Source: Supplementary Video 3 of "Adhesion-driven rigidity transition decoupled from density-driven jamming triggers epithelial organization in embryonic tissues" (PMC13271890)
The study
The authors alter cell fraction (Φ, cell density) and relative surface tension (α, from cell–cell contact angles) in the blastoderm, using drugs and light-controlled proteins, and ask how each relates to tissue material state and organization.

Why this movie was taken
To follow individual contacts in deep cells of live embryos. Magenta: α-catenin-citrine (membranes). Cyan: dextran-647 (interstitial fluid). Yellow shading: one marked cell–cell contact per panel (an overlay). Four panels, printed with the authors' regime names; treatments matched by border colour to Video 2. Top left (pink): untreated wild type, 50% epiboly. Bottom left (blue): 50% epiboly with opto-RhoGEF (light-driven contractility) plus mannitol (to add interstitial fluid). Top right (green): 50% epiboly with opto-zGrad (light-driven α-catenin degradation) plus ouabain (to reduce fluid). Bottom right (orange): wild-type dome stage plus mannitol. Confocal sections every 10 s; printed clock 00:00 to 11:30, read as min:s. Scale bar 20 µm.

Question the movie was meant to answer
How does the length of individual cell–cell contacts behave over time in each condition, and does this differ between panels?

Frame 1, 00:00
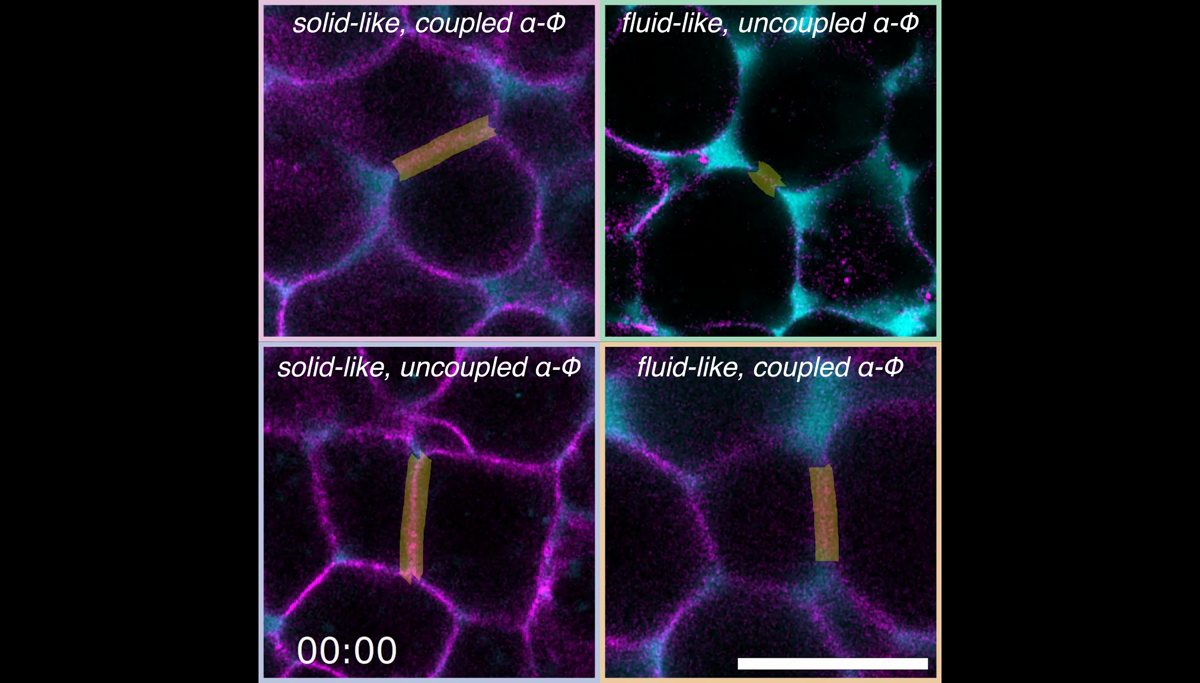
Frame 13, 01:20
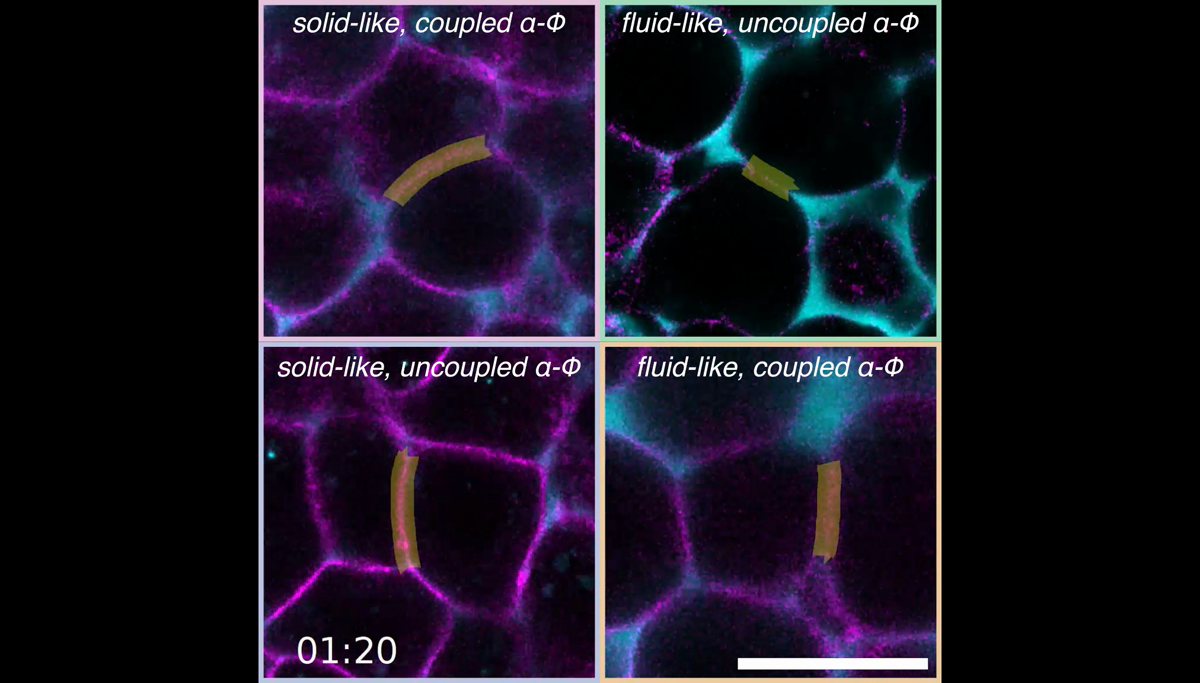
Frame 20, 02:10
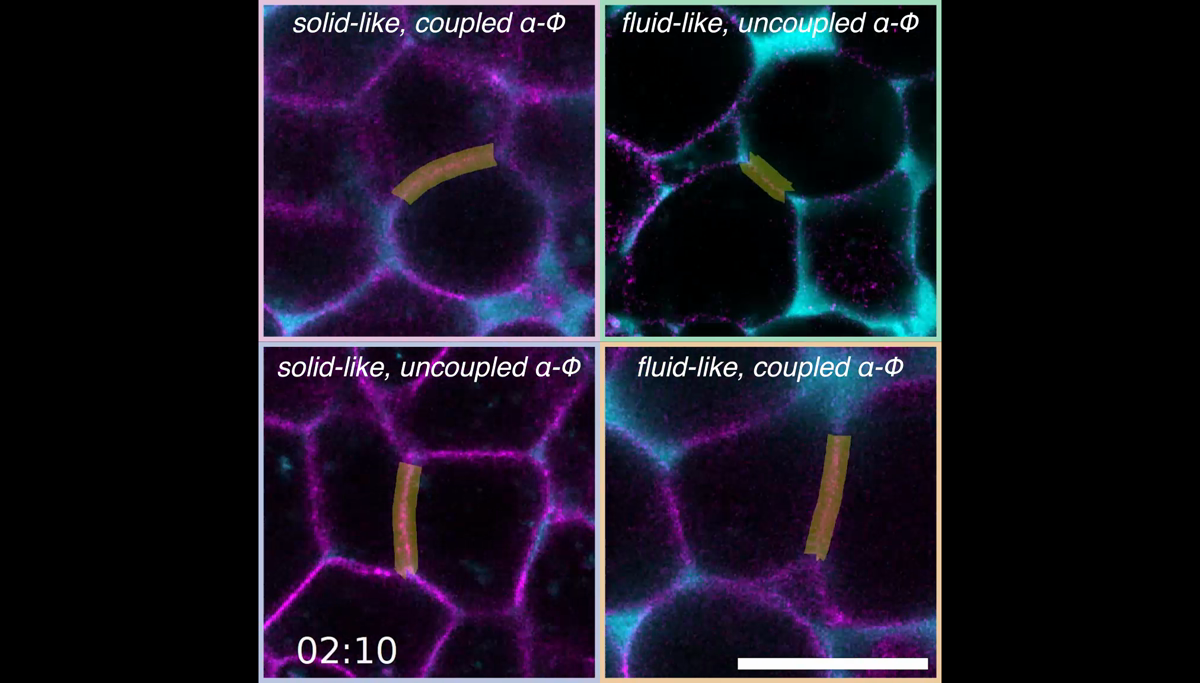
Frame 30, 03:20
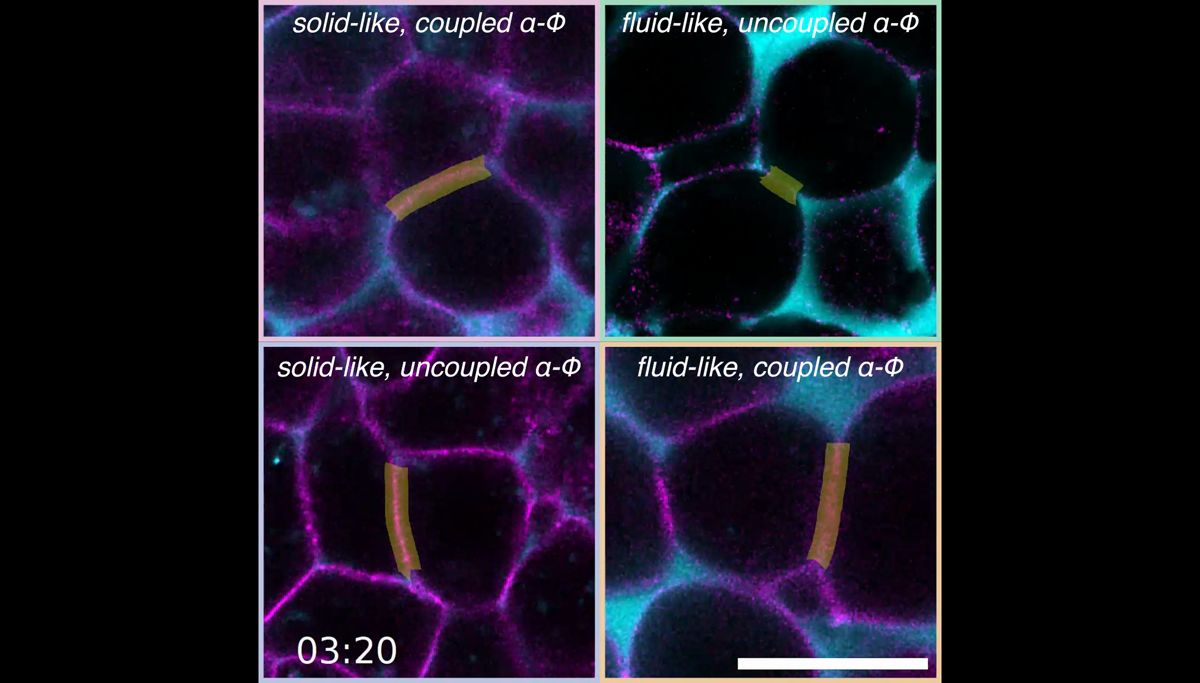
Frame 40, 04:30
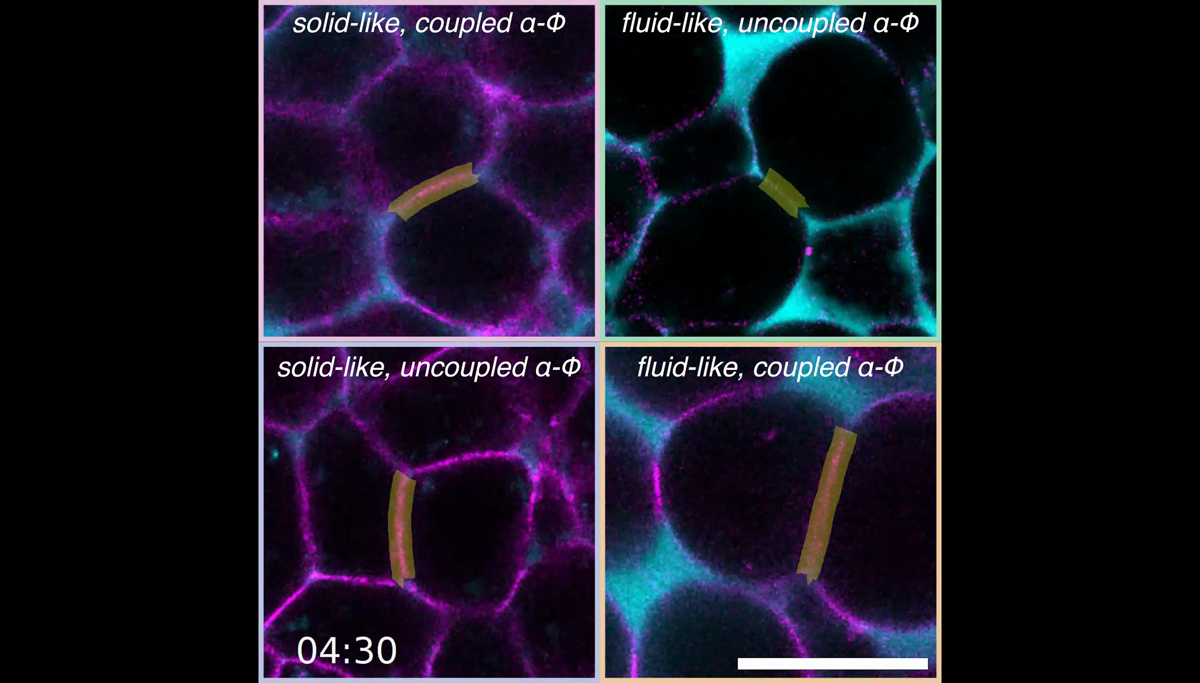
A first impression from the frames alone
Local fluid content drifts in opposite directions in the two fluid-like tissues, and contact length drifts against it. Seen: round α-catenin-depleted cells with large dextran corners become polygonal and separated by thin seams by about 08:30, while their marked contact goes from about 3.5 to 8-9 µm. In the dome tissue, dextran corners grow into broad channels between about 04:10 and 08:30, while the marked contact falls from about 16 to 11-12 µm. The opto-RhoGEF tissue gains only small fluid corners and the wild type changes less. Inference: part of the large length variance in the fluid-like contacts may be a slow response to changing local packing (perhaps ouabain and mannitol still acting) rather than steady fluctuation. This would weaken the notes' leaning toward tension over packing. A change of depth could imitate both trends.

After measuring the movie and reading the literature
Fluid near two contacts drifted, tissues did not oppose
Near two highlighted contacts the fluid between cells falls in one clip and rises in the other, but in wider views of the same two embryos it falls in both, and those contacts still vary more than the two solid-like ones after slow trends are removed.

What could not be tested comes first: there are no z-stacks, one contact per condition, and no series of delays after drug addition. Cause is therefore inferred.

In the non-confluent blastoderm, cells meet at contacts and fluid fills the corners. The reader proposed that fluid drains from the α-catenin-depleted, ouabain-treated tissue, accumulates in the dome-plus-mannitol tissue, and drags contact length the opposite way.

In the crops the fluid moves as described in 2 of 2 fluid-like panels, but contact length runs steadily against it in 1 of 2. Around the zGrad contact dextran area halves while the contact grows from 3.7 to about 8 µm, then settles near 6.9 µm. The dome contact rises from 9.6 to 14 µm while panel fluid also rises, then returns to 9.2 µm.

Opposite tissue drift is seen in 0 of 2 wider fields. Video 2 shows the same embryos; fluid falls in both, zGrad 0.125 to 0.111 and dome 0.212 to 0.165, at every threshold tried. Non-overlapping windows go down in 8 of 12 and 9 of 12, so local regions move both ways, and the displayed neighbourhoods are near the extremes of their fields (1st and 93rd percentile). Cells and pockets pass through the plane and fields nearly decorrelate. I infer rearrangement plus some out-of-plane motion.

Against my reading: the small zGrad field decline has the reader's sign, and RhoGEF plus mannitol gains fluid in 6 of 6 windows. Residual drug action is thus not excluded, although both drugs were given before the imaged stages and dome plus mannitol goes the other way. Wild-type field drift is undecided, because per-frame thresholding reverses it.

The consequence for tension versus packing is not supported in these four contacts. Raw zGrad length and fluid anticorrelate strongly, but detrending weakens this; RhoGEF is positive; dome depends on the region used. Fluid-like CV is 3.45 times solid-like raw, 2.84 after linear detrending and 2.20 after removing a 2-min running mean. The difference shrinks but stays. The zGrad trend is borderline against a stationary slow process (7% or 0.8%).

The paper computes CV on raw 10-min records, so the caution about slow trends is fair. Across conditions it finds no relation of CV to cell fraction (Fig. 2i, Extended Data Fig. 3p) and a clear one to α (Figs 2j, 3i). Its Fig. 3h contacts do not repeat the movie's trends by eye. The nearest study, Petridou 2021, uses the same 10-min measure. What is left is a small methodological note from four contacts.

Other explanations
1. Ongoing ouabain or mannitol action. About 10% as the main cause. For: zGrad field falls about 11% and RhoGEF + mannitol field rises. Against: dome + mannitol field falls 22%, opposite to its crop; ouabain was a bath from two-cell to sphere and mannitol was injected at high stage, before the imaged stages. Delay at imaging is not stated, so residual action is not excluded.

2. Depth change of the plane. About 40% as a contributor; overlaps with the preferred account. For: cells and blurred en-face membrane enter and leave. Against: no single field-wide decorrelation spike at the zGrad length jump; dips recur. Needs z-stacks.

3. Local fluid drives contact length. About 15%. For: zGrad raw r about -0.7; dome -0.65 to -0.83 detrended in the 10-µm disc. Against: zGrad weakens on detrending, dome weakens at the tips, RhoGEF is positive; disc geometry alone gives anticorrelation, and contact growth could exclude fluid.

4. Steady but slowly correlated length fluctuation in a short record. About 60%; compatible with the preferred account. For: stationary AR(1) with measured memory matches the zGrad linear trend in 7% of runs and dome's in 55%. Against: only 0.8% for zGrad with detrended memory.

5. Dimming or threshold. Affects WT: fixed thresholds fall (0.095->0.062) but per-frame Otsu rises (0.060->0.097), so WT field drift is undecided. Does not explain dome (99.5th percentile about 193->201).

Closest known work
Nearest: PMC8055543 (Petridou 2021, opened). Same: zebrafish blastoderm, contact-length CV over 10 min at 10-s steps by freehand line, fluid-based cell fraction. It reports that contact fluctuations do not correlate well with viscosity. Differs: cell fraction followed across stages, no within-movie fluid drift or detrending in the passages read. Left as new: only a comparison of raw and detrended CV in four contacts.

PMC5703647 (Curran 2017, opened). Same: persistent lengthening and shortening of junctions treated as stochastic fluctuation. Differs: confluent fly notum, no interstitial fluid.

PMC5450835 (Krens 2017, opened). Interstitial-fluid osmolarity alters zebrafish germ-layer surface tension; mannitol in culture. Differs: no contact-length time series in passages read.

PMC10622550: abstract only, not opened.

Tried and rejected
- Watershed areas of the two flanking cells as a depth test: unreliable (dome cell A 423->15->386 µm²), not used.
- Fluid in a 10-µm disc: confounded by contact length; 5-µm discs at the tips added.
- RhoGEF crop not located in Video 2.
- Overlapping-window percentiles are descriptive only; non-overlapping windows added.
- Not run: many contacts in Video 2 (resolution too low for reliable tracing), 3D fluid fraction (no z-stacks), drug-delay series.

